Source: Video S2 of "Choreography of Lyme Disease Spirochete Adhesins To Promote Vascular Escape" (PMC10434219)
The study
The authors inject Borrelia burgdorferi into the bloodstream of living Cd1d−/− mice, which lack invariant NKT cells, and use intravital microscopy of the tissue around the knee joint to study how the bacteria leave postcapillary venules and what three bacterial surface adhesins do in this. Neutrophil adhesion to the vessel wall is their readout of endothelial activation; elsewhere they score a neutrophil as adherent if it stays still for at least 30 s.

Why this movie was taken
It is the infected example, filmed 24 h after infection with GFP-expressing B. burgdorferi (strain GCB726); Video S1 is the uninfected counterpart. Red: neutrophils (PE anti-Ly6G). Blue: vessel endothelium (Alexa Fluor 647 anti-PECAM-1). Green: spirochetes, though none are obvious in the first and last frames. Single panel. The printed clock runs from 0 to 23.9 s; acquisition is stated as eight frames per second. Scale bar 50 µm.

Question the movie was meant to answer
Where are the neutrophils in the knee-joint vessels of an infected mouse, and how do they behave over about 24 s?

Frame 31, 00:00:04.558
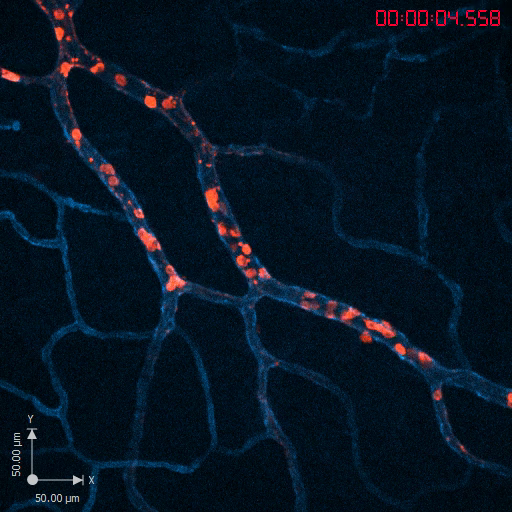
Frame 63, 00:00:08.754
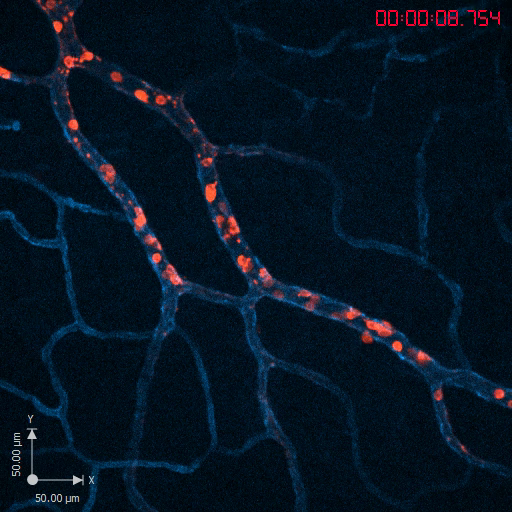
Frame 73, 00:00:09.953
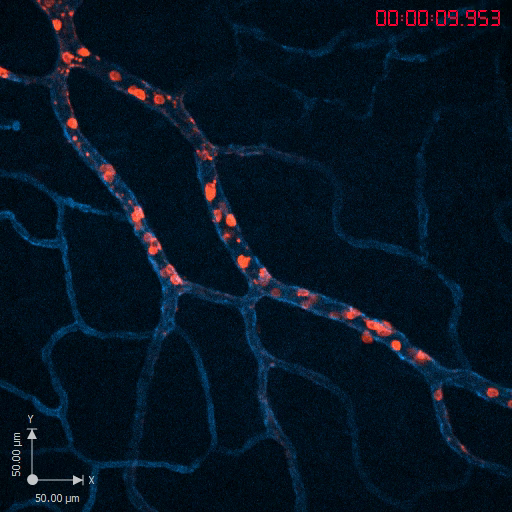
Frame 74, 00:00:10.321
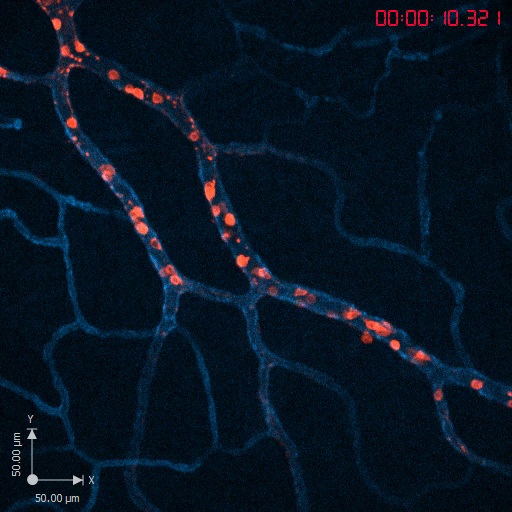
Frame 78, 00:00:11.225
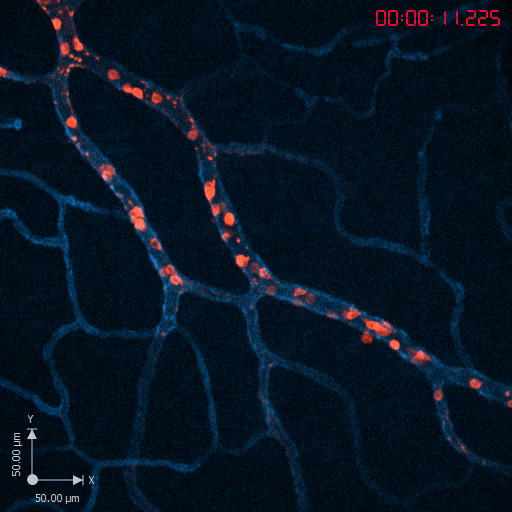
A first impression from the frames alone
Arriving neutrophils may knock held neutrophils loose. Seen: twice, a roller from the connecting vessel reaches the junction group and a neutrophil then leaves. The first arrival is at about frames 31-39, with a departure along the opposite wall by about frames 44-53. The second comes near the end, when the rear member of the pair beyond the junction leaves its place within a fraction of a second. Inference: contact, or a brief flow disturbance as the vessel is partly blocked, adds load to a weakly bonded cell. Retention would then be limited by traffic as well as by endothelial bonds. Alternatively, the arriving cell itself slips through the group, or the timing is chance. Two events cannot prove it.

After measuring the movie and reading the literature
One neutrophil perhaps jolted by an incoming cell
In one of two claimed cases, a slowly creeping neutrophil in an inflamed mouse joint vessel jumped about 10 micrometres just as another arrived behind it, but this could be chance, the other case began before any contact, and the cells that were truly stationary stayed put.

Two tests matter most, and they limit the claim. Sudden steps in the left venule do not follow arrivals from the connecting vessel more often than chance (1 of 8, p = 0.20, low power), and none of three fixed neutrophils followed was released by a passing or touching cell (0 of 3). A release rate after contact over many vessels cannot be measured here.

The two moments the first reader noticed are real, but they differ. In the first, the departing cell was a roller. It is in the mouth of the connecting vessel in the opening frames, pauses at the corner for about 1.6 s, and starts round the junction at about 2.8-3.0 s. The next roller was then about 24 px behind and touched the group only at 4.44-4.56 s. Departure began before contact. The cell did move faster afterwards, about 12 against 4 px/s, but made a similar surge later with nothing arriving behind it.

The second is better evidence. The rear cell of the pair had crept about 11 px in 12 s and was probably the roller of the first event (identity inferred). A second cell was suddenly swept along; at 21.37 s its smear lies just behind the slow roller, and by 21.55 s the roller has jumped about 10 px on to the fixed cell ahead. The cluster then holds about three cells' worth of red. Other regions changed no more than usual at that step. However, the roller had already shifted about 3 px while the newcomer was far off, and jumps this large are not rare in this venule. A push is slightly more likely than not; contact and cause are not resolved.

A third coincidence, at 0.57-0.85 s, was missed: one cell's worth of signal leaves the junction as the next cell steps up. A clock gap hides the order, and a queue moving up explains it as well.

Sudden forward jumps are expected when a rolling neutrophil's tether breaks (PMC4928115), and collisions between flowing and adherent cells are known in flow chambers (PMC3281875). The source paper reports only adherent counts (Figs 2 and 3, Methods, supplement). The uninfected movie shows one neutrophil in the frames viewed and cannot test the idea.

Conclusion: 1 of 2 events fits a jolt to a weakly bonded roller, cause untested. Nothing here shows that arrivals release held neutrophils or that traffic limits retention.

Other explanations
(a) Spontaneous slip or tether break coinciding by chance, about 30% for event 2. For: 7 of 8 sudden steps have no arrival in the preceding 1 s, among them 2.58-2.70 s, 7.20-7.37 s and L's jump at 9.95-10.32 s; tether breakage gives such jumps (PMC4928115). Against: R2 was right behind the cell that jumped. (b) Brief flow surge moving R2 and the rear cell together, about 15%. For: R2 sped up suddenly after 20.3 s and the rear cell crept forward in the same interval. Against: at 149->151 the other regions measured were below their own 95th percentiles. (c) The arriving cell is the one that departs: excluded for event 1 (L is separate and ahead of R); in event 2 the rear place empties while three cells' red accumulates, but which of the three later emerges ahead is unknown. (d) Artefact: compression and the clock gap at 147-149 limit timing, but the jump is between frames 150 and 151, after the gap. (e) Queueing, a departure letting the next cell step up: fits the extra early event equally well.

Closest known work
PMC3281875 (opened, passages): in a flow chamber, tumour cells approach, collide with, aggregate with and detach from adherent neutrophils, with local shear and drag changing by relative position; it cites models of two-cell collision and of red cell-white cell interaction near walls. Same: flowing cells collide with adherent ones and alter local forces. Different: in vitro, tumour cells, about capture. PMC4928115 (opened, passages): a tether break gives a rolling neutrophil a sudden forward microjump; same kind of jump, no collision, in vitro. What is left as new is one in vivo example of a slow roller jumping as another neutrophil arrives, cause untested. Eight searches run; no returned title was an in vivo count of release after collision, though the search only covers openly licensed papers by title and abstract.

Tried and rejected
Blue-channel registration was unusable: it returned zero shift up to the compression refresh at frame 74 and a constant value after it, as if the background were frozen. The first jitter reference was lost (score down to 0.19); a side-branch cell replaced it. My first track of R2 locked on to a static object and was discarded; R2 was remeasured by centroid. A field-wide surge at the jump was tested and not supported. Timing of sudden steps against arrivals was tested and does not beat chance; it uses eight hand-merged steps and two arrivals, so its power is low.

